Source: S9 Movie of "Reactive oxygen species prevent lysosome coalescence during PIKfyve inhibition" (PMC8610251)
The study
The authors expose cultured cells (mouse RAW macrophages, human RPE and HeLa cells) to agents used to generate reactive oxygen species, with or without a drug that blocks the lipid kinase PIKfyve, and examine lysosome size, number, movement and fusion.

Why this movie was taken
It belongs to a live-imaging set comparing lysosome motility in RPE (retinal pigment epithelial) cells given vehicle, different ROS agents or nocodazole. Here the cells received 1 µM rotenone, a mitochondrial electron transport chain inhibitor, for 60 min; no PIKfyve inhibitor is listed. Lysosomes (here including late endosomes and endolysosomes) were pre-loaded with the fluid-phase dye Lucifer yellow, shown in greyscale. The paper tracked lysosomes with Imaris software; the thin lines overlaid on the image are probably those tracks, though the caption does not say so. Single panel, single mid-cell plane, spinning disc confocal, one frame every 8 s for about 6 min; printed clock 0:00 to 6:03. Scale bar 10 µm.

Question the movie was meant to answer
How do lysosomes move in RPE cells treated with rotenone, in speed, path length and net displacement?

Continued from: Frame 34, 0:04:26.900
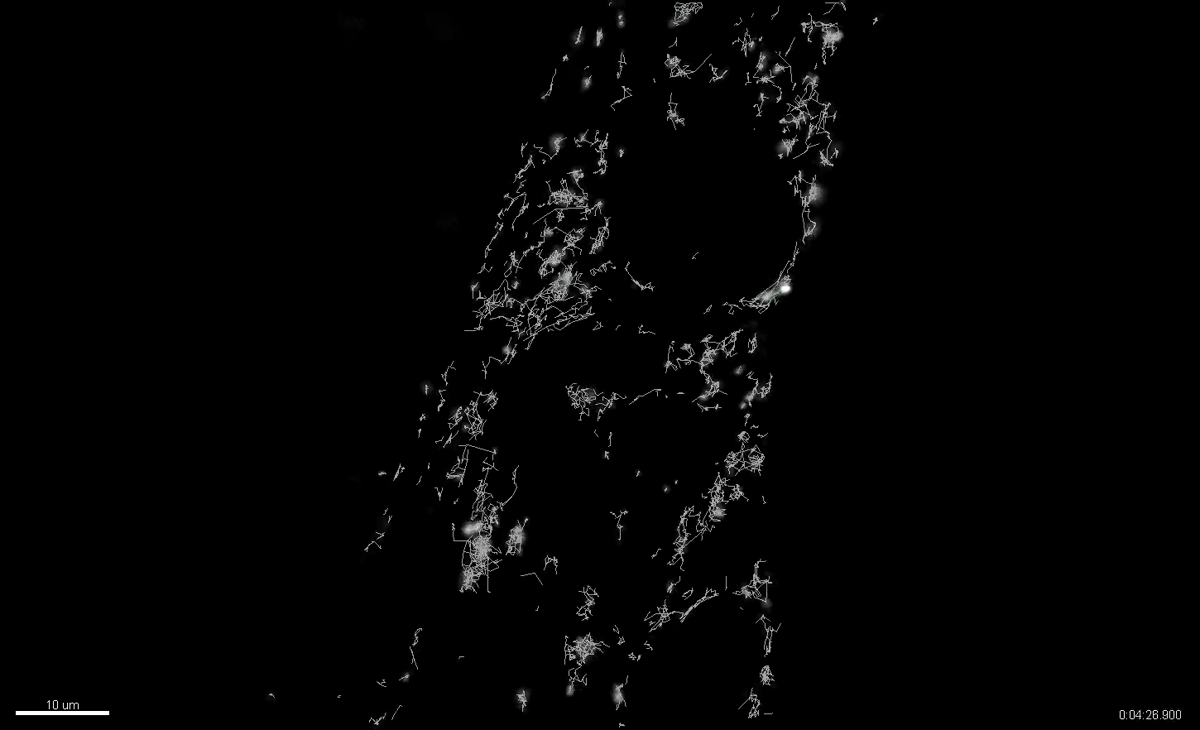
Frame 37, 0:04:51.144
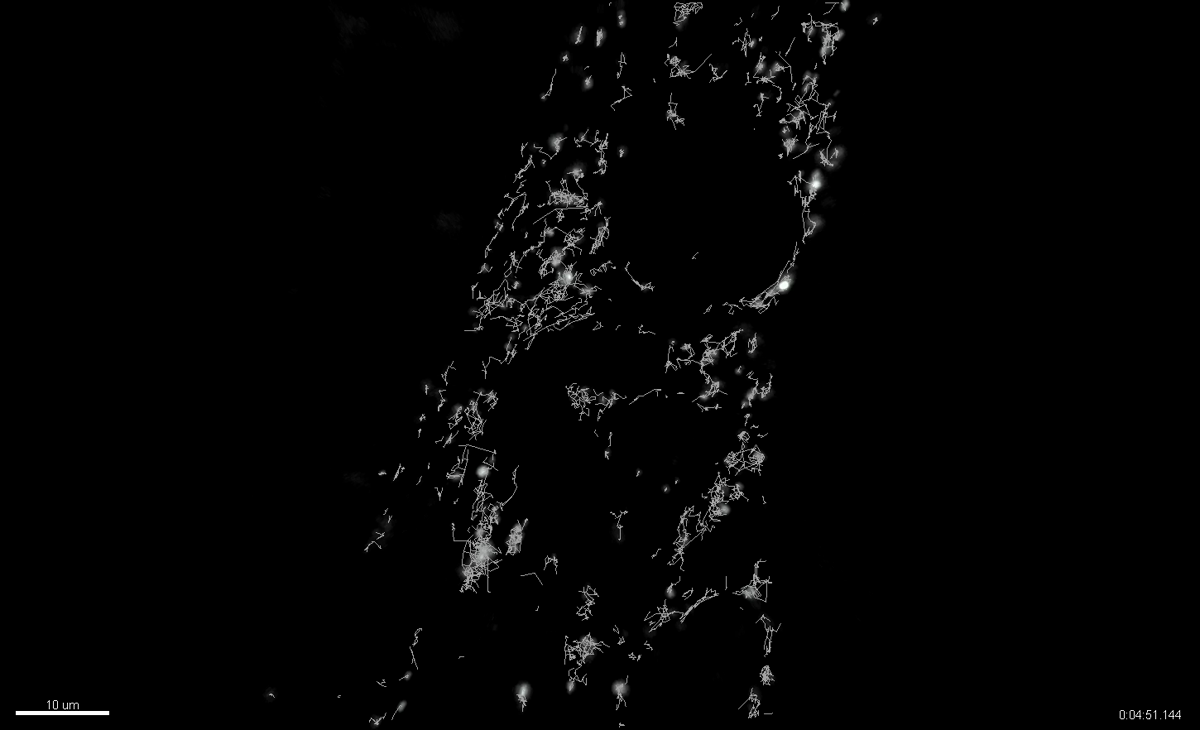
A motor-driven run probably breaks the stall in the lower-left cytoplasm, so some rotenone-treated lysosomes can still move fast. Within 8 s the broad, two-lobed body there shrinks to one dim remnant as a compact bright lysosome appears about 4.5 µm away along the cell's long axis. If one lobe made that trip, it ran at nearly 0.6 µm/s, the fastest step so far and within the usual microtubule-motor range, leaving its companion behind. It then nearly vanishes, and a bright body returns about 2 µm farther on. The most economical reading is one lysosome travelling partly in depth, though separate lysosomes crossing the plane would look similar.

Under the putative nucleus the pair comes apart. The leader holds for 16 s and then shifts about half a micrometre, while most of the dim tail drops back about 1 µm, ending some 3 µm behind with a dark gap between; only a faint stub stays beside the leader. This fits two lysosomes letting go, or a stretched tubule breaking, and argues against complete fusion. The leader looks broader and brighter at the end, but other bodies and faint haze brighten too, so this need not mean dye transfer.

Farther along the margin, the brighter lysosome sharpens while creeping about 1 µm away from the pair, undoing its earlier slip. Most others remain confined.

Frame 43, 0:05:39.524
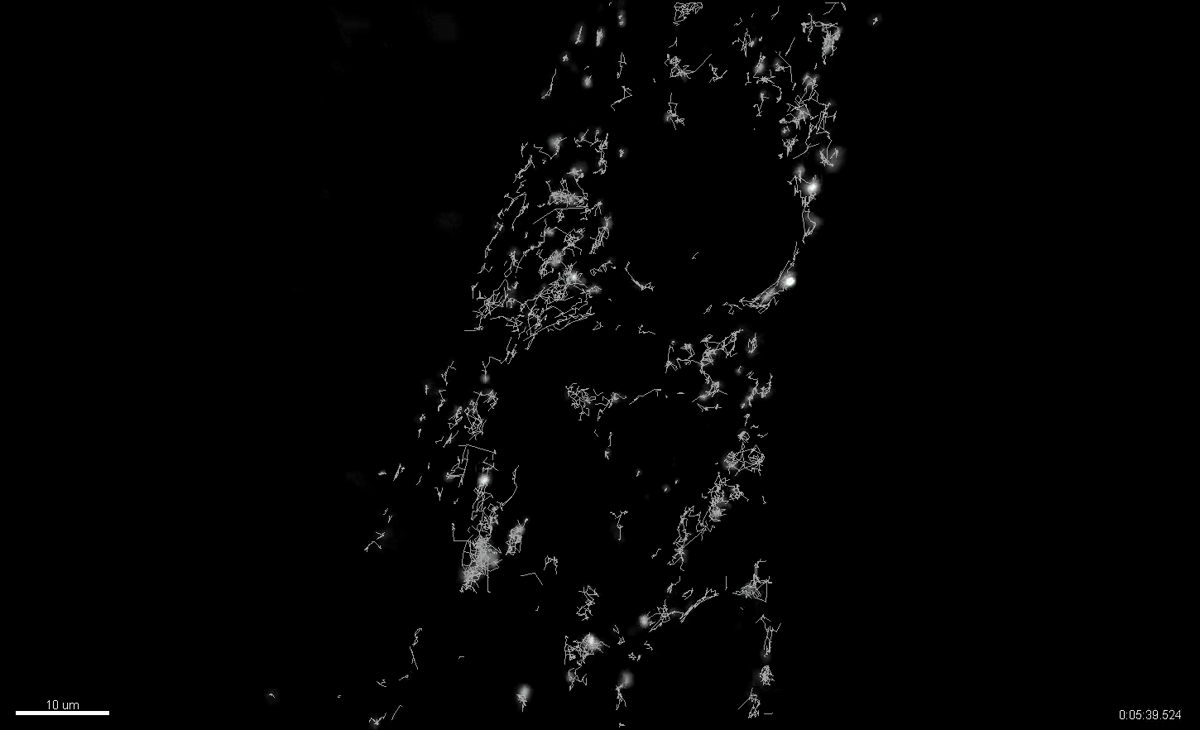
Rotenone-treated lysosomes return to pausing and short-range movement, so the fast lower-left run I inferred looks like a brief episode. The bright lysosome there holds within about 0.6 µm for some 32 s, then slips a little over 1 µm back toward the dense cluster over the last 16 s. It may be recoiling on a tether or have changed its dominant motor.

In the lower cytoplasm, two bright lysosomes become visible within the same 8 s, around 5:23, probably by entering the focal plane. One wobbles by under 1 µm. The other leaves the end of the smooth arc and closes on it by about 1.5 µm in 16 s (0.1 µm/s), in line with the arc, as slow transport on a microtubule would do. They remain several micrometres apart, so nothing suggests docking.

Under the putative nucleus the leader creeps about 0.7 µm onward in 48 s. Its former partner stays roughly 3 µm behind, apart from it, until 5:31, then follows by about 0.7 µm in the last 8 s. Both thus move the same way at different times, as separate cargoes on one route would. The brighter lysosome farther along dims and slips back about 0.5 µm. Most others remain confined, so net displacement stays small.

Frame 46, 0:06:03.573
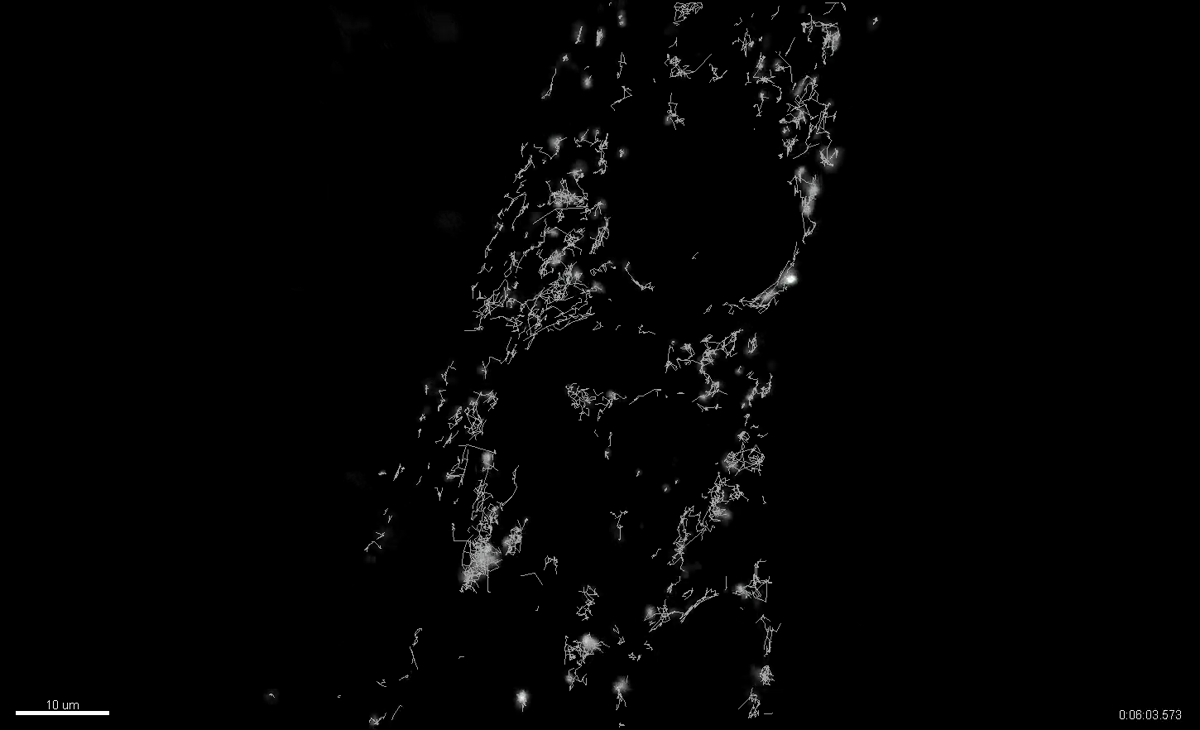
Reversal again dominates rotenone-treated lysosome traffic. The bright lower-left lysosome barely moves for 8 s, runs about 1.6 µm away from the dense cluster in the next 8 s (roughly 0.2 µm/s), then adds over half a micrometre while dimming. This more than undoes its earlier slip, as switching between opposing motors or release from a tether would do.

In the lower cytoplasm, the lysosome that had left the arc returns about 1 µm toward it, mostly in the first 8 s, then pauses, so its approach to the neighbour did not last. The pair's leader stays within about 0.3 µm, with its dimmer partner some 3 µm behind and only faint signal between, so fusion remains unsupported. The brighter lysosome farther along fades, while a second body brightens about 2 µm nearer the pair in the last 8 s. Either it ran there and left a fainter neighbour behind, or the neighbour ahead of the pair moved up to it.

Over six minutes, reversals add path length while most lysosomes end near where they began. Microtubule transport probably persists, but without vehicle cells this movie cannot show whether rotenone slowed it, or whether ROS, ATP loss or tubulin binding would be responsible.

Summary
Lysosomes carry Lucifer yellow in their lumens. Motors probably move them along microtubules between pauses, while tethers and crowding hold them locally. After 60 min of rotenone they remain dispersed, and most jiggle within a few micrometres throughout.

The clearest traveller is the leader of a bright pair under the putative nucleus. It starts moving by 0:40, when its partner takes the faster step (about 0.25 µm/s). The two close, part slightly by 1:05 and are unresolved by 1:37. They then seem to slide past each other, look similarly bright around 2:42–2:58, and by 3:14 form a bright head with a dim tail. The tail falls behind, and by 4:51 most of it lies about 3 µm back across a dark gap. Docking or overlap without complete fusion fits best. The leader ends about 7 µm from its start, if the same lysosome leads throughout; their overlap hides this.

Lower-left lysosomes pause, shift focus and reverse; one probably runs at nearly 0.6 µm/s around 4:35. Faint haze present at 0:00 is weaker in mid-movie and visible again at 6:03, and the early dimming is mostly one step. Focus or image scaling therefore explains it better than bleaching alone.

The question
The movie answers this partly. Rotenone-treated lysosomes mostly make confined, reversing movements, so path length exceeds net displacement. Runs are brief, roughly 0.2–0.35 µm/s, with one inferred step near 0.6 µm/s (4:27–4:35). The leader's 7 µm over six minutes averages only 0.02 µm/s net (0:00, 1:05, 3:14, 4:27, 6:03). The overlaid paths, probably full-length tracks, agree: most are compact tangles.

The same study's companion movies help, with one vehicle and one nocodazole (10 µM) cell. Linking the brighter spots in the same way gives mean 8 s steps of about 0.4 µm with rotenone, 0.3 µm with vehicle and 0.1 µm with nocodazole. So this cell does not resemble one whose microtubules have been depolymerised, and no slowing against vehicle is evident. Rotenone can bind tubulin and destabilise microtubules [PMC3436760], but any such effect here left transport largely working.

Three cells cannot settle a modest effect. Eight-second sampling misses short trips, movement in depth is lost, crowding invites linking errors, and nothing here reports ROS, ATP or tubulin.

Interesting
1. Two lysosomes stay in contact or overlap for minutes, swap order and then separate. They could be tethered, exchange content partially, or be joined by a tubule that breaks. Their brightness depends on focus, so it cannot show whether dye was shared. Loading two dyes separately, with a membrane marker and faster z-stacks, would distinguish these.

2. Several lysosomes use one route along the nuclear margin, and the pair's leader makes net progress while others reverse. A shared microtubule bundle is likely but unseen. Tubulin co-imaging, with acute kinesin-1 or dynein inhibition, would test this and show which motor dominates. ER contacts could explain the stalls: in other work SNX19 tethers endolysosomes to the ER and restricts their motility [PMC8316374]. An ER marker would test this.

3. Mobility seems uneven within the cytoplasm: lysosomes beside the nucleus stay confined in dense clusters, while some along its margin and at lower left run. Crowding, tethering, or local microtubule or ATP differences could explain this. I am moderately unsure, because bright lysosomes are easier to follow. Regional 3D tracking with ATP and tubulin reporters, in vehicle and rotenone cells, would test it.

